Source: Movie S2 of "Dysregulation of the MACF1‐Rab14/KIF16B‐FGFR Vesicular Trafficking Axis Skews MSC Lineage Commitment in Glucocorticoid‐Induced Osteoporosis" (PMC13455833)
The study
The authors ask how long-term glucocorticoid exposure affects the choice of mesenchymal stem cells between bone and fat fates, and test whether the cytoskeletal linker protein MACF1 has a part in the transport of FGF receptors inside these cells.

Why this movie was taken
It is one of a pair comparing control (sh-NC) and MACF1-knockdown (sh-MACF1) mouse C3H10T1/2 cells; from the order in the text this should be sh-MACF1, but the file itself does not say so. Cells express mCherry-FGFR1 (red, FGFR1 vesicles) and were given 20 ng/mL FGF2. The paper does not say what the green channel is. Single panel, live confocal imaging, 1 frame per 10 s; no clock is printed. Scale bar 25 µm. By the matching figure legend, white and yellow circles mark FGFR1-positive vesicles, the white arrowhead an immobile reference point, and the yellow arrow the direction of vesicle trafficking. These marks are drawn on by the authors.

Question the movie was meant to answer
Do FGFR1 vesicles move in these cells, and if so how far, how fast and in which direction?

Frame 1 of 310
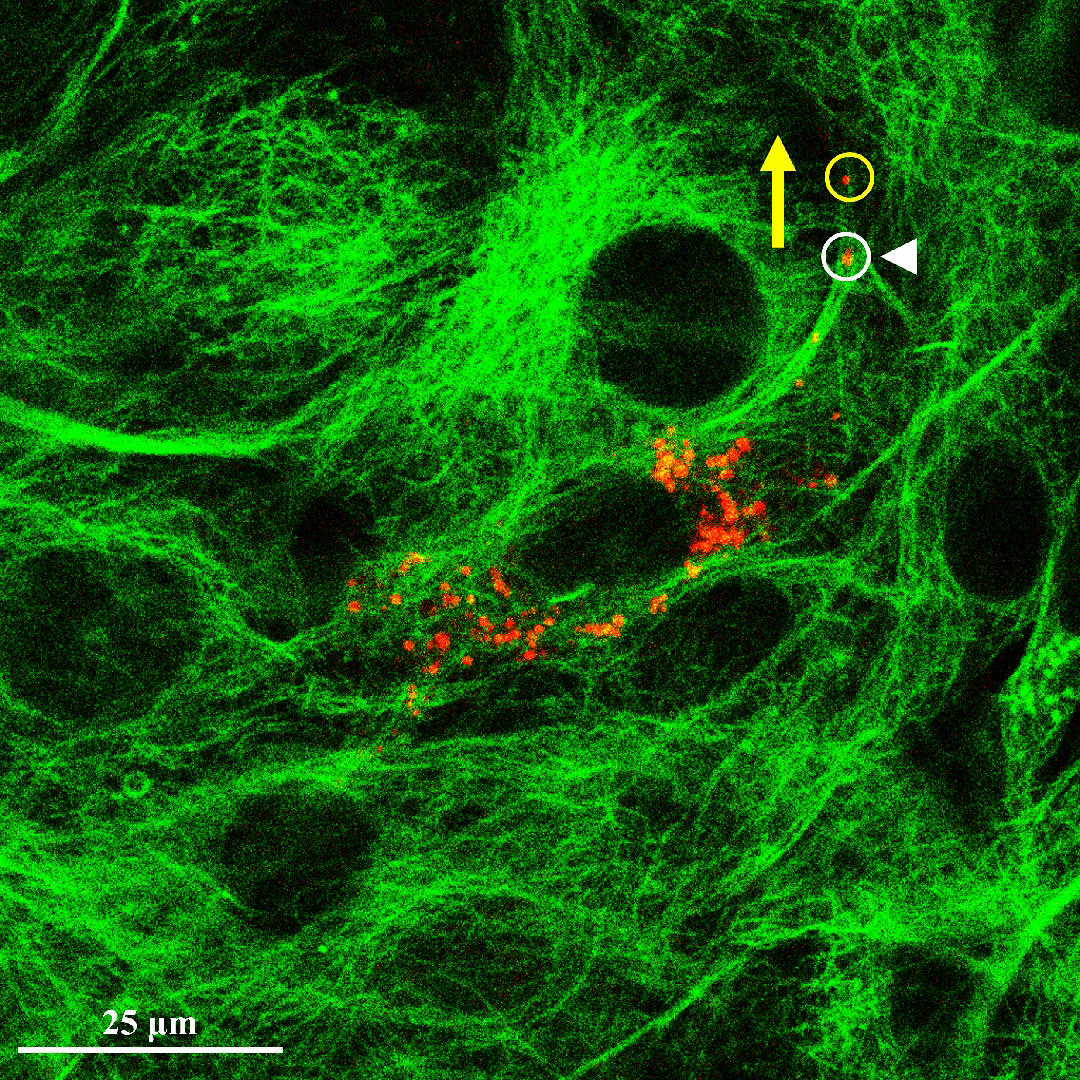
These are C3H10T1/2 mesenchymal cells packed side by side, and the system in question is how they move FGF receptors internally. From other work, newly made FGFR1 travels from the Golgi toward the plasma membrane, while FGF2 drives receptor at the surface into endosomes for recycling or degradation. Motors on microtubules carry much of this traffic: kinesins mostly outward, dynein mostly toward the cell centre. MACF1 links microtubules to actin, so its loss, if this is the sh-MACF1 movie, could disturb the tracks or the cargo's access to them.

The unidentified second channel shows a dense network of fine, curving filaments and thick bundles that leaves the nuclei dark, probably microtubules. mCherry-FGFR1 is concentrated in what looks like one expressing cell, with vesicles crowded at both ends of an elongated nucleus. That fits a perinuclear Golgi, endosomal or lysosomal pool; the label cannot say which, or whether the receptor is outbound or internalised.

A few vesicles lie apart, several along a curved bundle leading away from the cluster. The reference vesicle sits at its far end, and the tracked one is about 7–8 µm beyond, over a sparser meshwork. That placement suggests filament-guided transport, but a single frame cannot show movement; the arrow is the authors' reading.

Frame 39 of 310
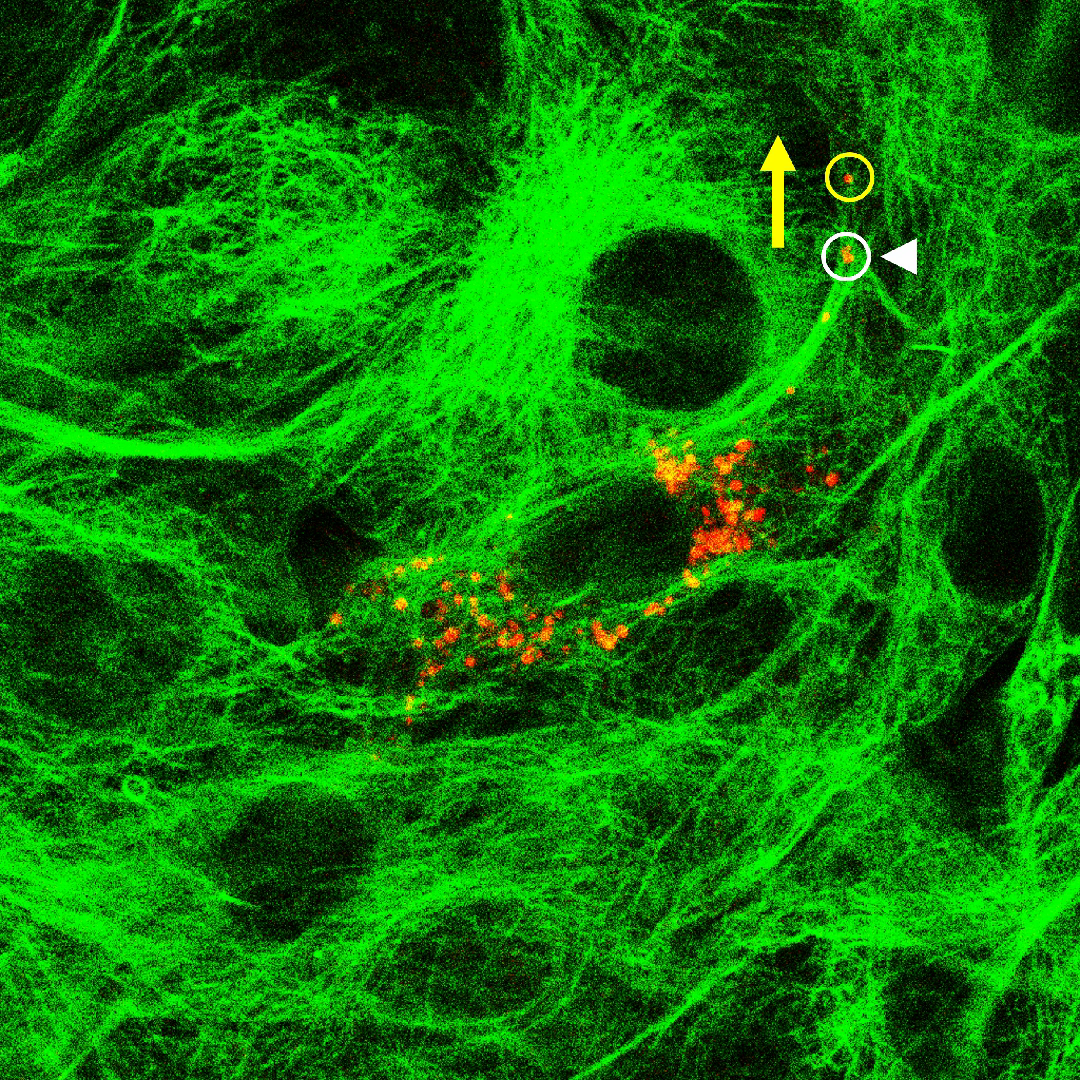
FGFR1 vesicles and filaments all change place at once here, so this is a cut between two images rather than a movement. The opening still was held unchanged until the frame before; now the fine filament network, both receptor pools and the vesicles on the curved bundle sit in a different arrangement. One 10 s step is unlikely to redraw so much of a cell that keeps its thick bundles and nuclei, so the still was probably taken at another time in the series.

The vesicle nearest the reference lies about 2.5 µm farther out along the bundle than in the still, and its neighbour about 1 µm nearer the perinuclear cluster. Without knowing which image came first, these differences give neither direction nor speed, and say nothing yet about kinesin or dynein.

What the new image does establish is the starting state: two bundle vesicles almost 8 µm apart, a small compact vesicle beside the bright one at the loose fringe of the larger cluster, and a tracked vesicle still about 7–8 µm from the reference. Both poles of the nucleus hold crowded receptor pools, as in the still.

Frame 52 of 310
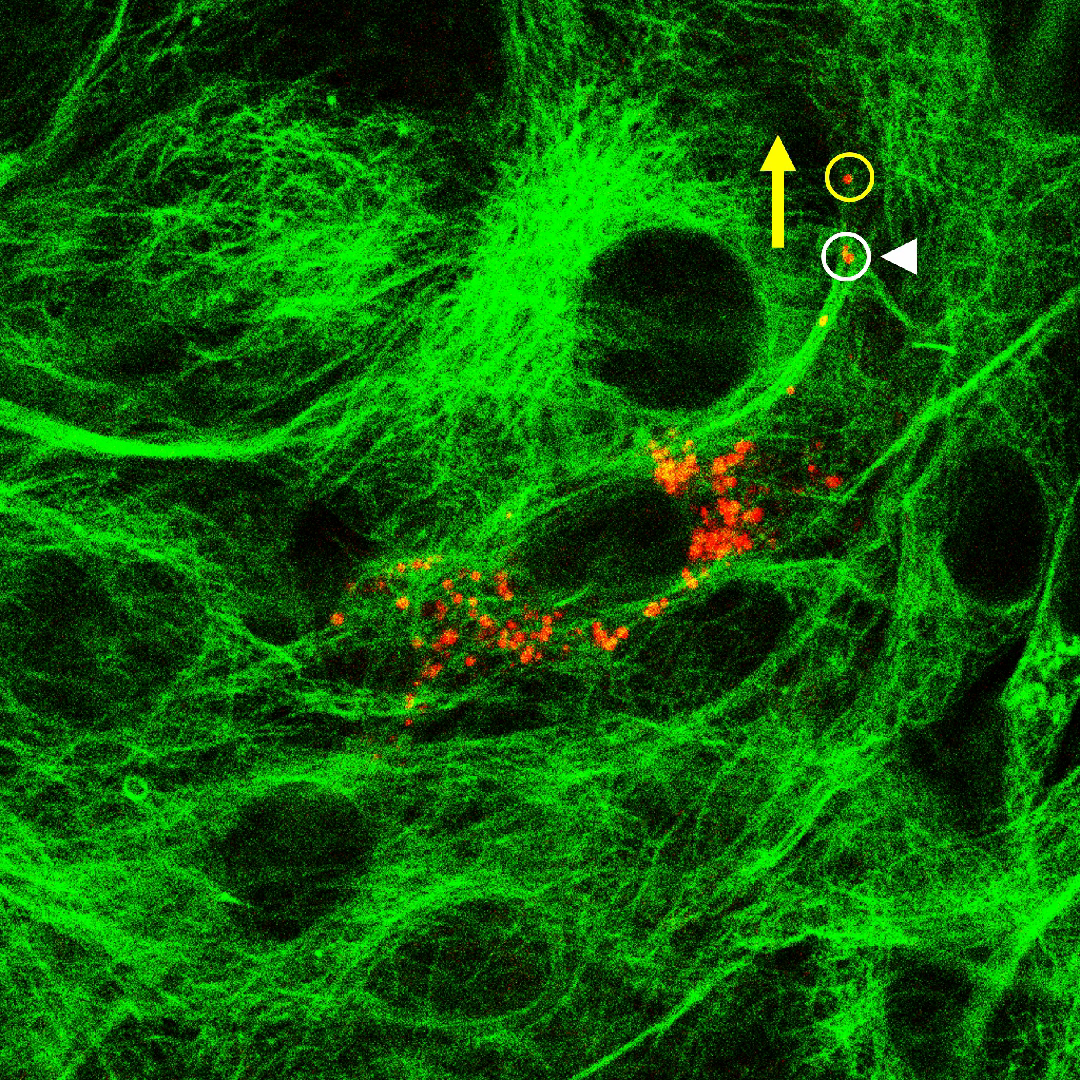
FGFR1 vesicles are mostly paused over this first step between two successive exposures, nominally 10 s apart. The clearest shift is in the vesicle on the curved bundle nearest the reference, which has slipped about half a micrometre toward the perinuclear cluster, less than its own apparent width. Its neighbour on the bundle has not moved measurably, so the bundle as a whole did not slide. Stop-and-go motion is common for endosomes carrying both kinesin and dynein, and vesicles bearing both motors pause and reverse even in a purified system (PMC10662051). Here, though, so small a step could equally be a loosely tethered vesicle jiggling or the bundle flexing.

The tracked vesicle keeps its spacing from the reference, so outward transport along the arrow is not seen. It may be anchored, or waiting for a motor or track to engage. The crowded pools at both nuclear poles also keep their arrangement, and the filament network is largely stable, so an intact-looking network does not by itself guarantee continuous transport. Pausing alone cannot be attributed to MACF1 loss.

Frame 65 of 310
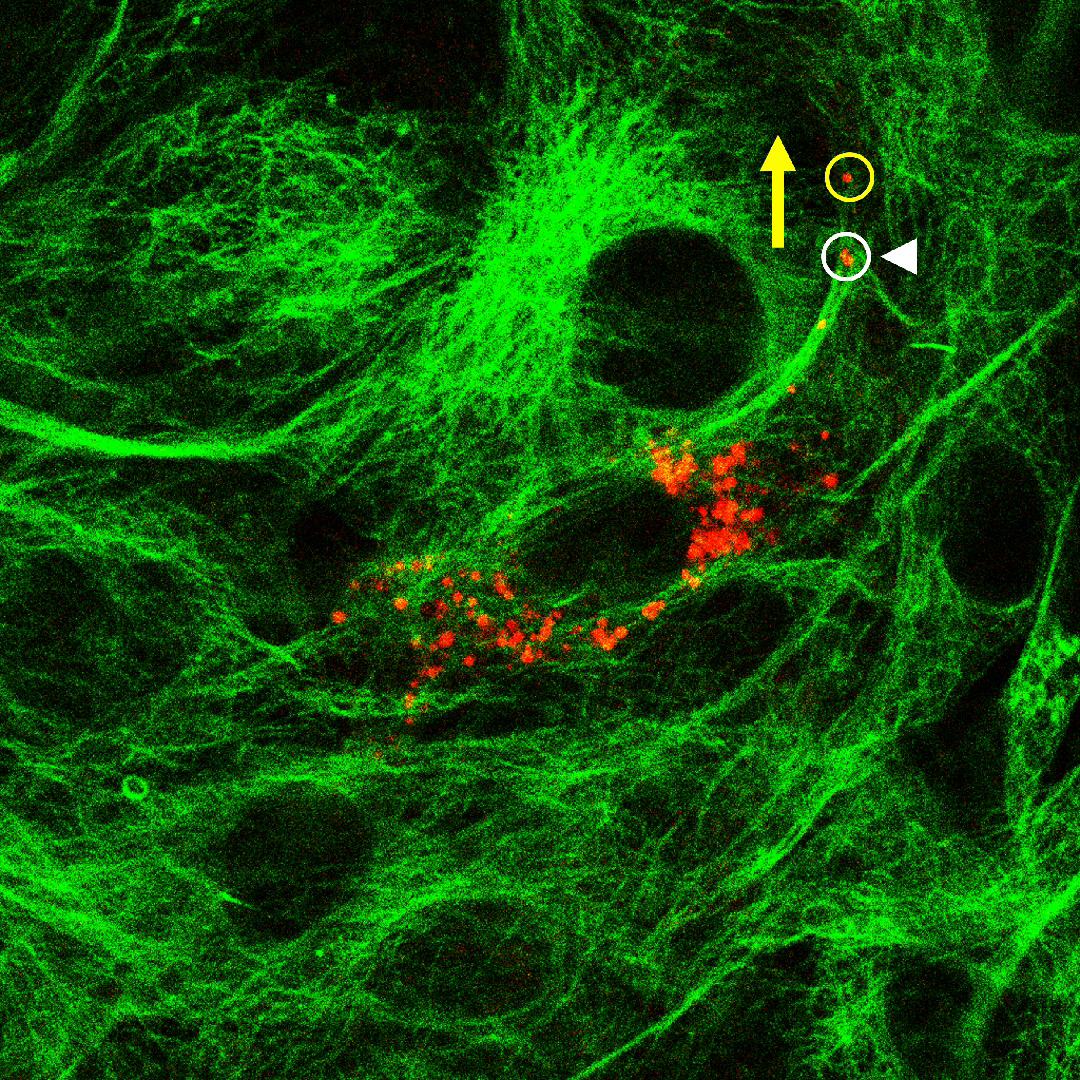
FGFR1 vesicles still make mostly short, local movements, but at the loose fringe of the larger perinuclear cluster, on the side away from the nucleus, one may have travelled further. A spot there is gone, and a distinct one now sits about 3 µm away, while its bright neighbour has barely moved. This could be a short motor-driven run on a fine track. Equally, the first vesicle may have left the focal plane while a faint spot seen earlier near the new position came into focus.

On the curved bundle, the vesicle nearest the reference has edged a few tenths of a micrometre further toward the cluster, too little to separate slow inward transport from bundle flexing. The tracked vesicle still holds its distance from the reference.

Nearby fine filaments have bent and rearranged while the thick bundles persist, so the tracks themselves are partly mobile. The packed pools remain in place, which fits crowding or anchoring.

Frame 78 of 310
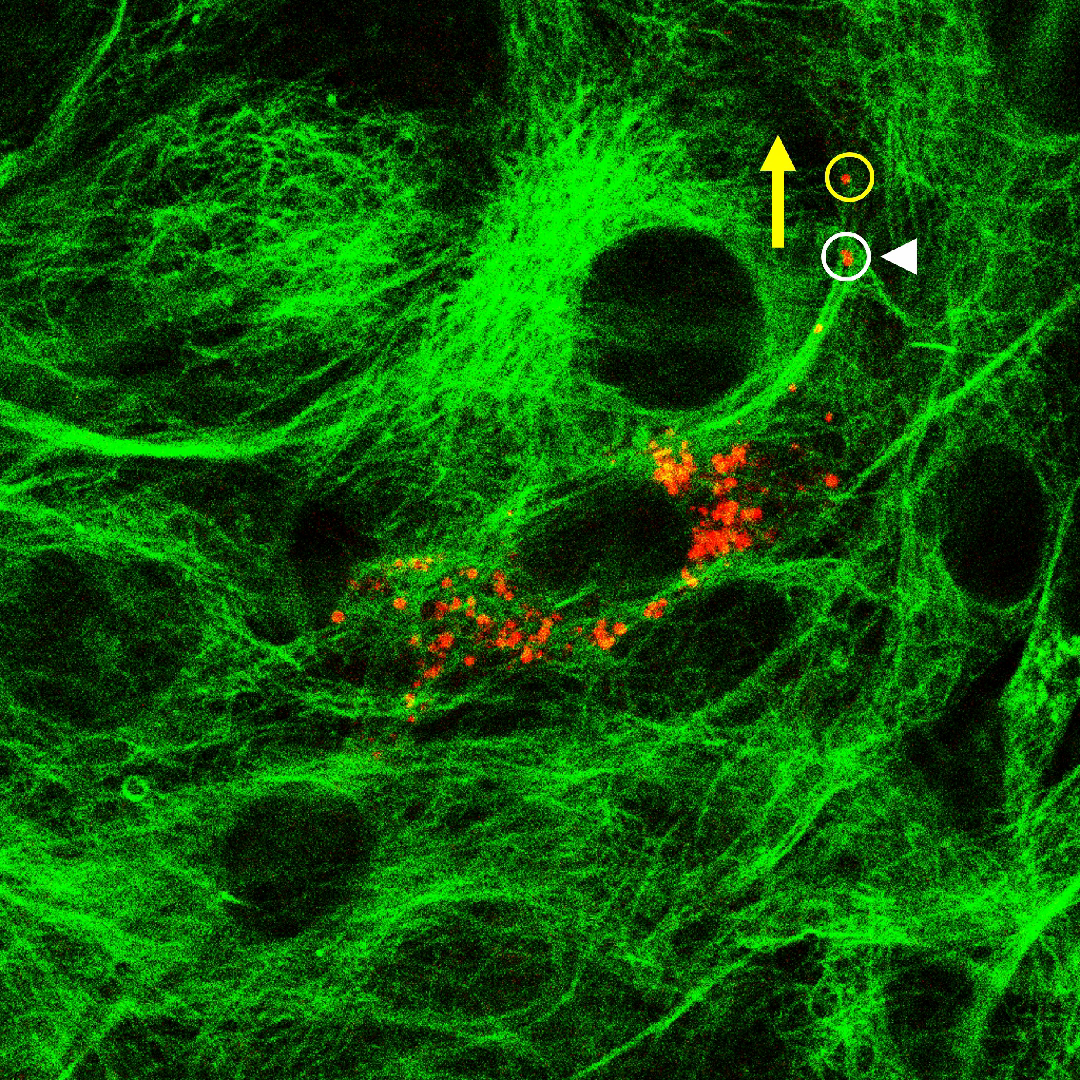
An FGFR1 vesicle at the loose fringe of the larger perinuclear cluster appears to be still travelling. The one that seemed to have run about 3 µm has shifted a further 1.5–2 µm, away from the packed pool, while its bright neighbour has stayed put. If it is the same vesicle, a second displacement favours a real run over the focal-plane explanation offered earlier. A motor on a fine filament is the probable cause, but no single track can be picked out beneath it.

On the curved bundle, the vesicle nearest the reference has slipped back about another half micrometre toward the cluster, its third small inward step, while its neighbour barely moved. Steps repeated in one direction now favour slow, intermittent inward transport, probably by dynein, over random jiggling, though local bundle bending remains possible.

The tracked vesicle still shows no outward movement relative to the reference. The packed pools shift only locally, so mobility remains confined to a few peripheral vesicles.

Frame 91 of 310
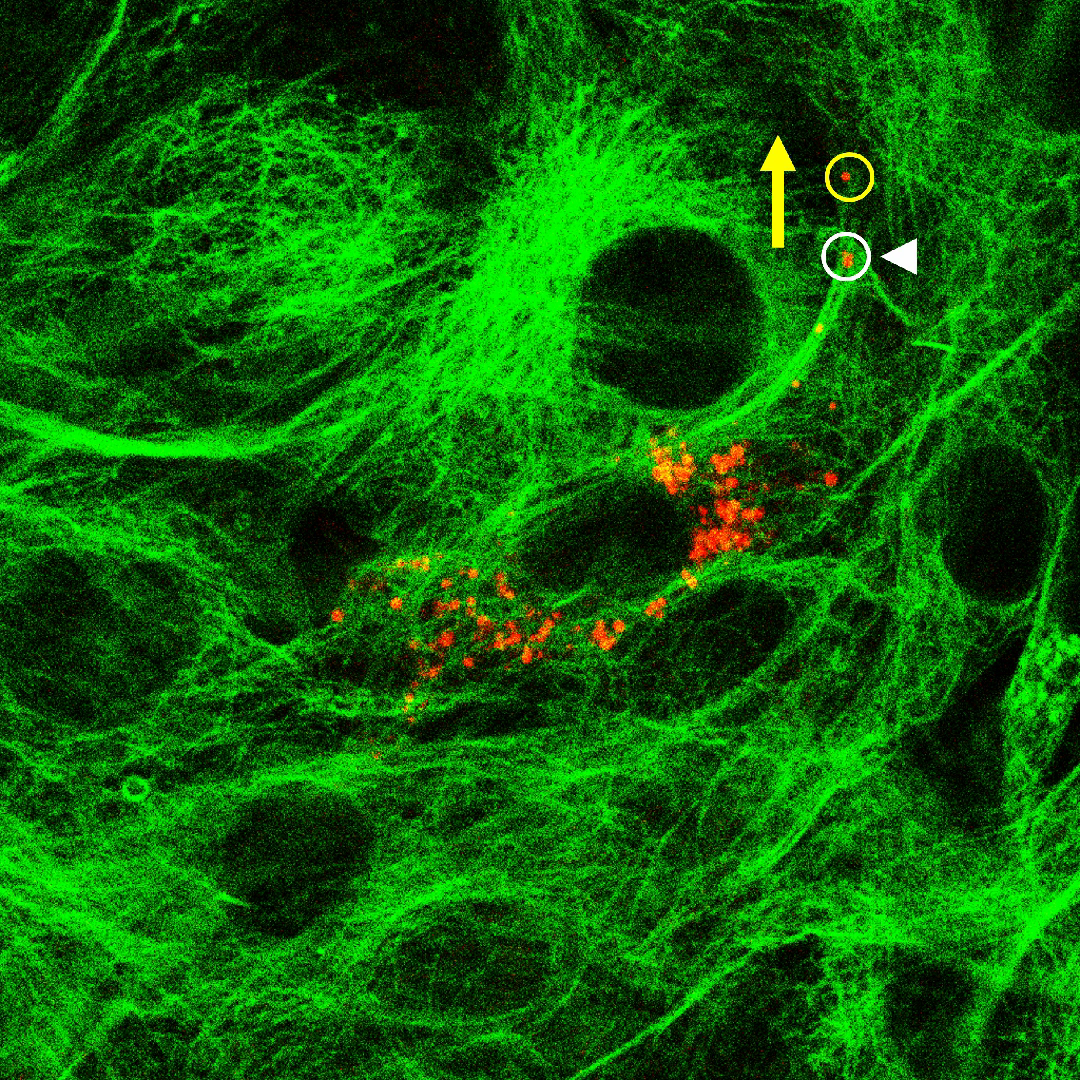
An FGFR1 vesicle at the loose fringe of the larger perinuclear cluster keeps moving the same way. It has gained about another micrometre from the packed pool, while its bright neighbour stays within a few tenths of a micrometre of its place. A third displacement in one direction strengthens the case for directed transport, probably motor-driven. Its steps are shrinking, though, as expected if it spends more time paused or reaches a denser meshwork.

On the curved bundle, the vesicle nearest the reference has paused after its three inward steps, and its neighbour has edged about half a micrometre outward. One pause is what intermittent dynein transport would also show, so it does not overturn that reading; the neighbour's opposite step makes sliding of the whole bundle a poor explanation, though local flexing or balanced motors remain possible.

The tracked vesicle may have gained a few tenths of a micrometre from the reference along the arrow, too little to call transport. Fine filaments shift again around stable thick bundles, and both packed pools keep their layout.

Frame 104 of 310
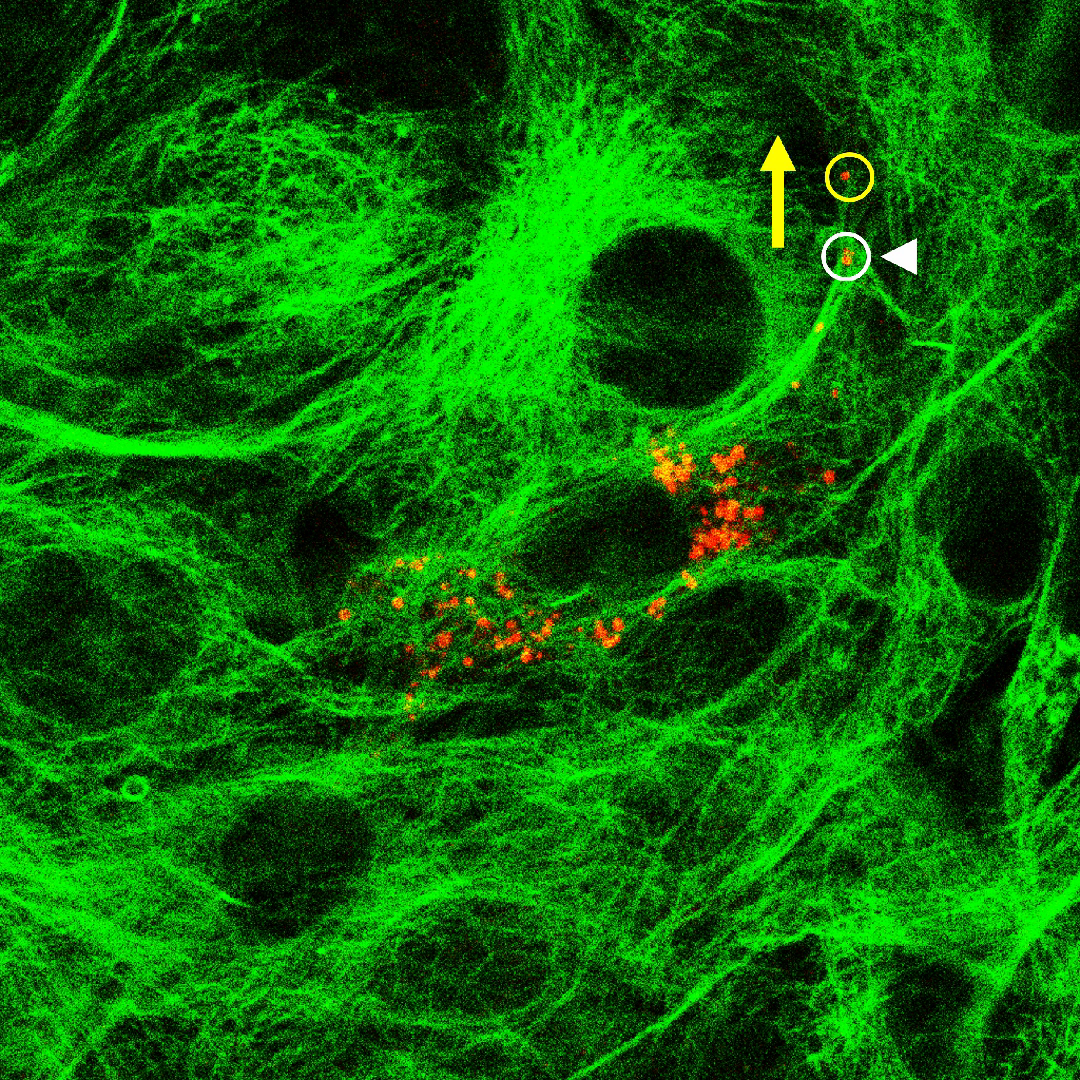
An FGFR1 vesicle at the loose fringe of the larger perinuclear cluster continues outward, gaining about another 1.2 µm while its bright neighbour moves only a few tenths of a micrometre. If it is the same vesicle, this fourth displacement in one direction supports slow, interrupted motor transport. Its step did not shrink again, so my suggestion of progressive slowing is weakened.

At the opposite nuclear pole, an outlying vesicle has shifted about 0.7 µm toward the nucleus, more than most nearby vesicles; a brief inward run or local filament pulling could explain it. Both vesicles on the curved bundle are essentially paused, and the tracked vesicle shows no clear outward gain over the reference.

Filaments around the neighbouring nucleus have rearranged, with a bundle along its edge now clearer and fewer strands over it, though a small focus change may contribute. Vesicles beside it stay in place, so this remodelling does not sweep the receptor pool along.

